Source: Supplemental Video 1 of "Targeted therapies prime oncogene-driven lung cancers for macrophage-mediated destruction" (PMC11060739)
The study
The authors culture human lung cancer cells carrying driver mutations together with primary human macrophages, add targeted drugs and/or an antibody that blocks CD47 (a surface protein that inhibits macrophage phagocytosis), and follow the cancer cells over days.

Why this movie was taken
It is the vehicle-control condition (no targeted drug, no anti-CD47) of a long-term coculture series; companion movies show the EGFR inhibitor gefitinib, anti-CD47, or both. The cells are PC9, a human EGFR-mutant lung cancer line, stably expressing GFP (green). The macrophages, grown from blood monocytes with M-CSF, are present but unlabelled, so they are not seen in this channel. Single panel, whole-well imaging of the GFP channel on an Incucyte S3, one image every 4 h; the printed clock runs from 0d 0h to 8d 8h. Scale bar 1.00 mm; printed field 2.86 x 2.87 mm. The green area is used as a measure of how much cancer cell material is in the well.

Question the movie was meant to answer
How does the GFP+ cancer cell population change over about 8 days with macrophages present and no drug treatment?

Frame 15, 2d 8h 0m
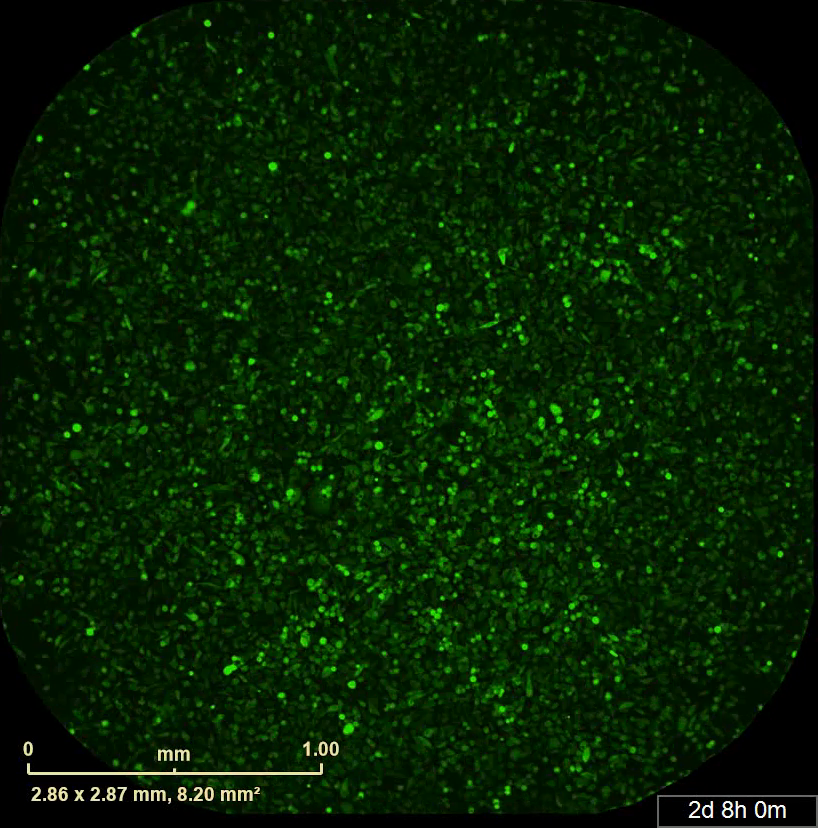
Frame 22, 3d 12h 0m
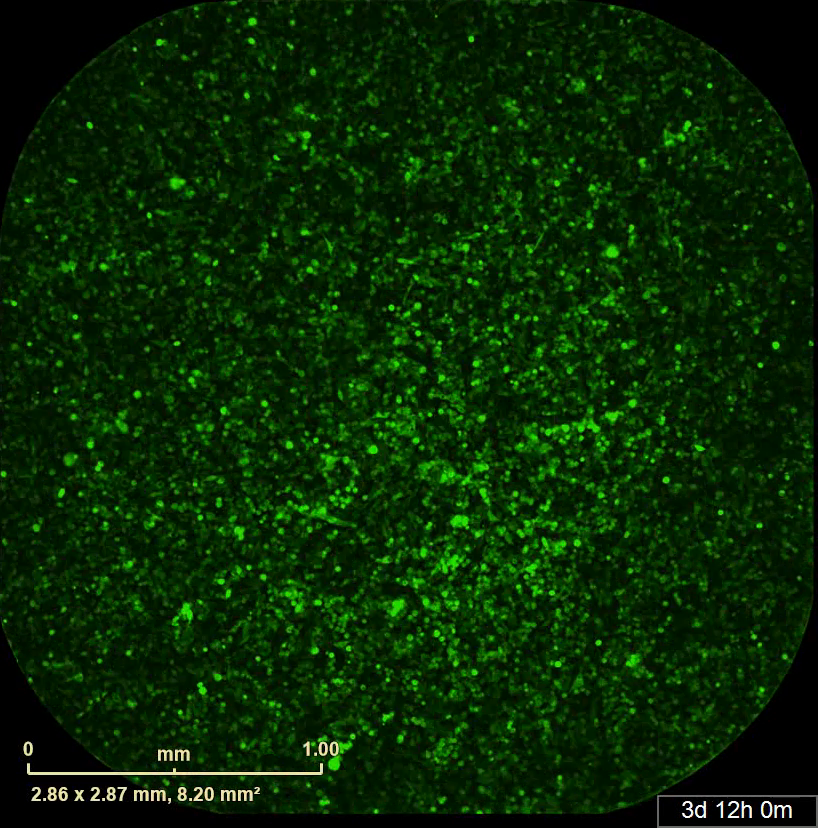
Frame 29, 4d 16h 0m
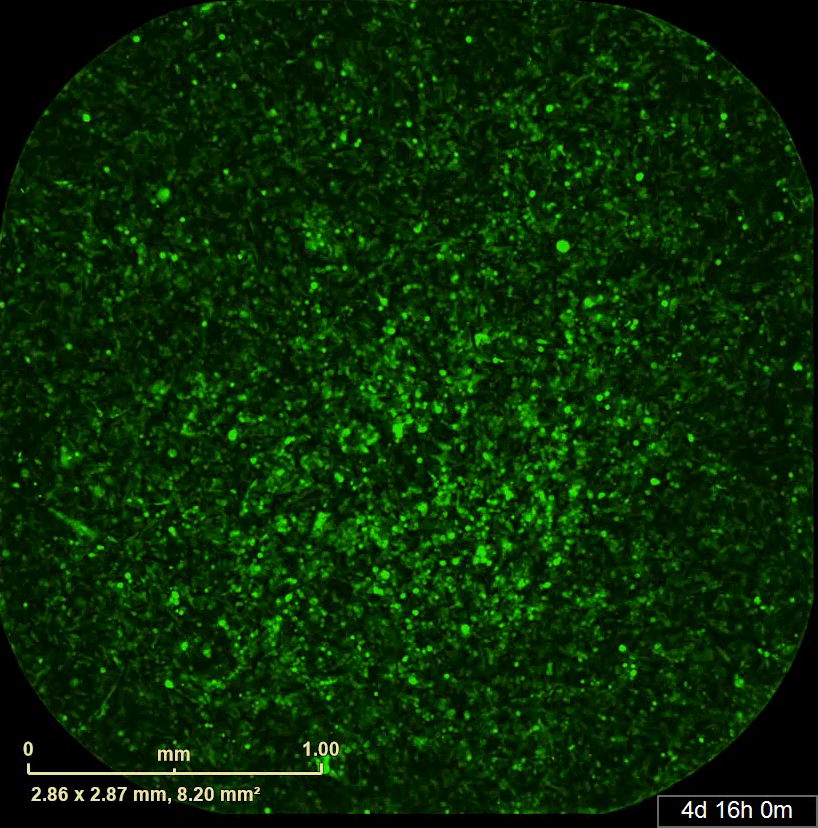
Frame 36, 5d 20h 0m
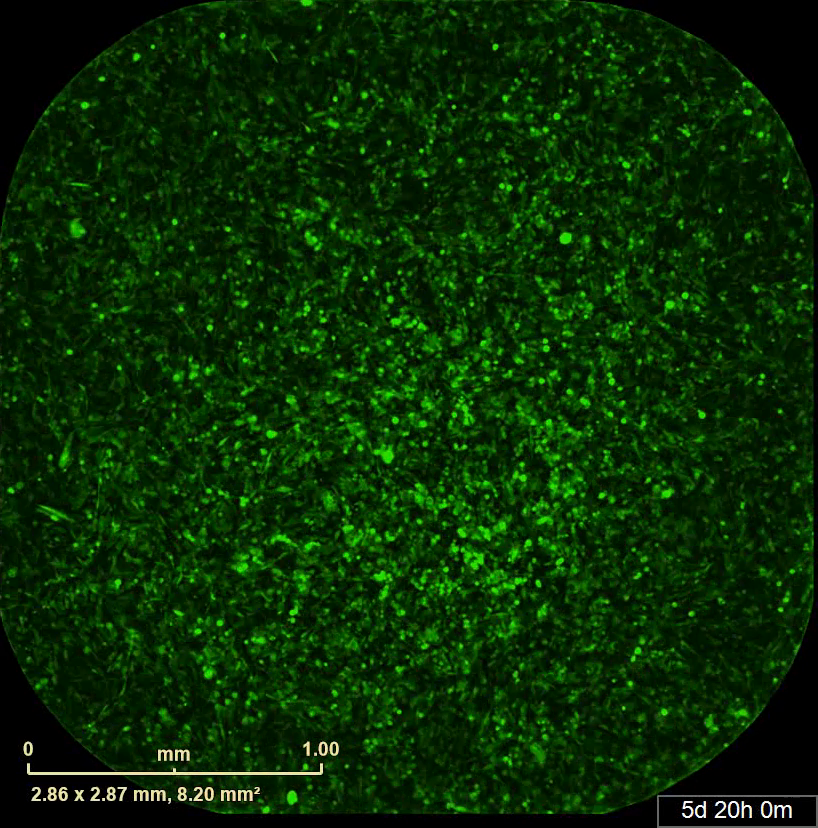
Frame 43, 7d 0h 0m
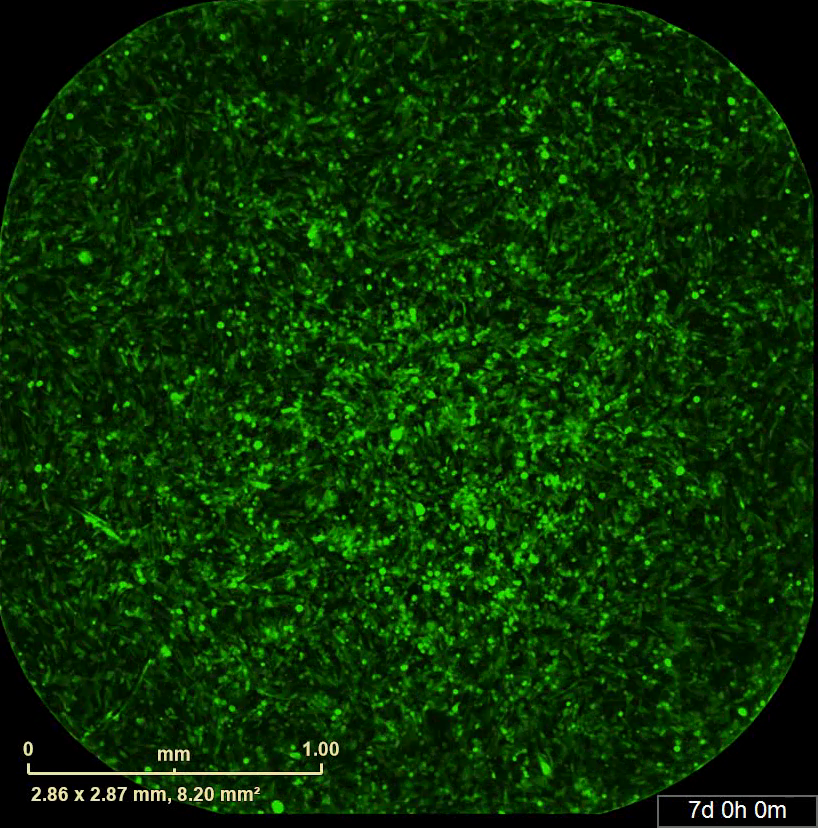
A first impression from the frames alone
One giant cell appears traceable for about 6.5 days without visible division, switching from migration to a stationary compact state. Seen: a large bright body in the upper left is recognizable from about 1d 20h to 8d 8h. It stays near one place at first, moves stepwise toward the margin around 4d 16h to 5d 16h, then sits almost still and compact until the end. The notes record the migration but not the long arrest or the full lifetime. No pair of giant daughters is apparent in the frames supplied, although the surrounding population expands several-fold. Inference: a long-lived, non-dividing polyploid or senescent-like cell is likely; a macrophage carrying GFP is possible. Its survival beside macrophages raises the question of whether giant cells resist engulfment, perhaps by size or surface CD47.

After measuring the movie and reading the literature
One giant green body followed for 6.5 days
One oversized green body, about twice as wide as other rounded cells, can be followed for 6.5 days in a lung cancer and macrophage culture without visibly splitting, but it stops and starts rather than switching once to a halt, and whether it is one living giant cancer cell was not testable.

What cannot be settled comes first. No DNA, membrane, macrophage or viability marker accompanies this movie, so whether the object is a single living polyploid cancer cell is inference. Two parts of the first reading came out against it: the one-way switch to arrest, and the hint of resistance to engulfment.

The track itself is real. From 1d 20h to 8d 8h one large bright body has a unique match in 39 of 39 successive links, including its largest step of 133 um. It begins about 31-35 um wide and ends near 50 um; other rounded cells have a median of 18-20 um. Its GFP rises by about 40% in the first day and afterwards never halves lastingly. Small daughters budding off between images cannot be excluded.

The body may have begun as a spread giant cell. One lies 8 px away in the preceding frame, a distance reached by chance in 1.8% of trials, but the frame before that is not linked by the same test.

Behaviour is stop-and-go: a pause from 2d 16h to 3d 8h, travel until about 6d 12h, then slowing. It was round before its main travel and did not compact later. Travel was independent of surroundings, whereas the late slowing was shared: the whole well became static and small round neighbours slowed to a similar step. Crowding is sufficient.

Three giants were inspected individually. One, this body, lasts to the end. The second vehicle giant breaks up over frames 38-39. The anti-CD47 giant, about 61 um and present from the first frame, vanishes between frames 26 and 27, cause unknown. Long large tracks number 7 in vehicle, 23 in anti-CD47, and 0 in each gefitinib-containing movie; many are probably clusters, with one well per condition, so no rate follows.

The paper measures GFP area. Supplemental Fig. 7 shows another PBS well at 6d 12h, also with one large round bright body near its edge and no comment on it; the phase panel is too coarse to identify it. The nearest opened paper, PMC10338627, describes enlarged, undivided, mobile PC3 cells after cisplatin; spontaneous giant cells in tumour lines are also known. What remains new is one undrugged example beside macrophages. The deciding test is high-resolution phase imaging plus DNA, membrane and CD68 staining of several such bodies.

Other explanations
1) Tight cluster or cell-in-cell body (about 22%). For: round, grows to 45-50 um; clusters are common in these wells. Against: smooth single outline, changes as one.
2) Macrophage or fused macrophage loaded with GFP (about 14%). For: steps up to 133 um in 4 h. Against: as bright as whole cancer cells for 6 days. Needs CD68.
3) Dead or dying rounded body, carried or loosely attached (about 13%). For: round for days, similar body breaks up. Against: GFP does not leak away, lobed shapes, travel independent of surroundings.
4) Succession of different bodies (about 1%): excluded by 39 of 39 unique links.
5) Drift or display artefact as cause of the track: excluded.
6) Specific arrest programme behind the late halt: not needed; whole well slows.

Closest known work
Nearest, PMC10338627 (opened passages): cisplatin-induced giant PC3 cells do not divide over 10 days, keep enlarging and are more motile than parental cells. Same: enlarged, non-dividing, mobile. Differs: drug-induced, prostate, DNA measured, many cells, no macrophages, spread shape.
PMC5923373 (opened passages): review; giant cells arise spontaneously in tumour lines; giant cells stay viable for weeks after treatment. Differs: other lines, no macrophages.
PMC6199859 (opened passages): A549 giants under staurosporine, resting up to two months; flattened, drug-induced.
Search openings only, not opened: PMC10531202 (tetraploid cells more motile), PMC4675895 (fused macrophages take up large targets).
Left as new: only the setting, one undrugged PC9 example beside macrophages. Searches gave no direct match.

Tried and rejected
First tracker (peak plus half-maximum) jumped to a small neighbour at frame 30; replaced by a size-selective detector. The strict 20 px linker split the giant's own track (longest piece 19 frames); the 40 px linker recovered it over frames 16-51. Positive control for loss: on the second giant the same rule followed frames 19-38, unique candidate in 14 of 20 frames, then jumped 173 um to a smaller object at frame 39, where the giant has broken up. An earlier draft called the spread precursor probable for frames 10-11; the chance test supports only frame 11 weakly, so this was lowered. That the second giant also began as a spread cell is by eye only. Prolonged mitosis followed by failed division at frames 12-14 cannot be tested at 4 h without DNA. Survival of giants between wells was not compared statistically: one well per condition.

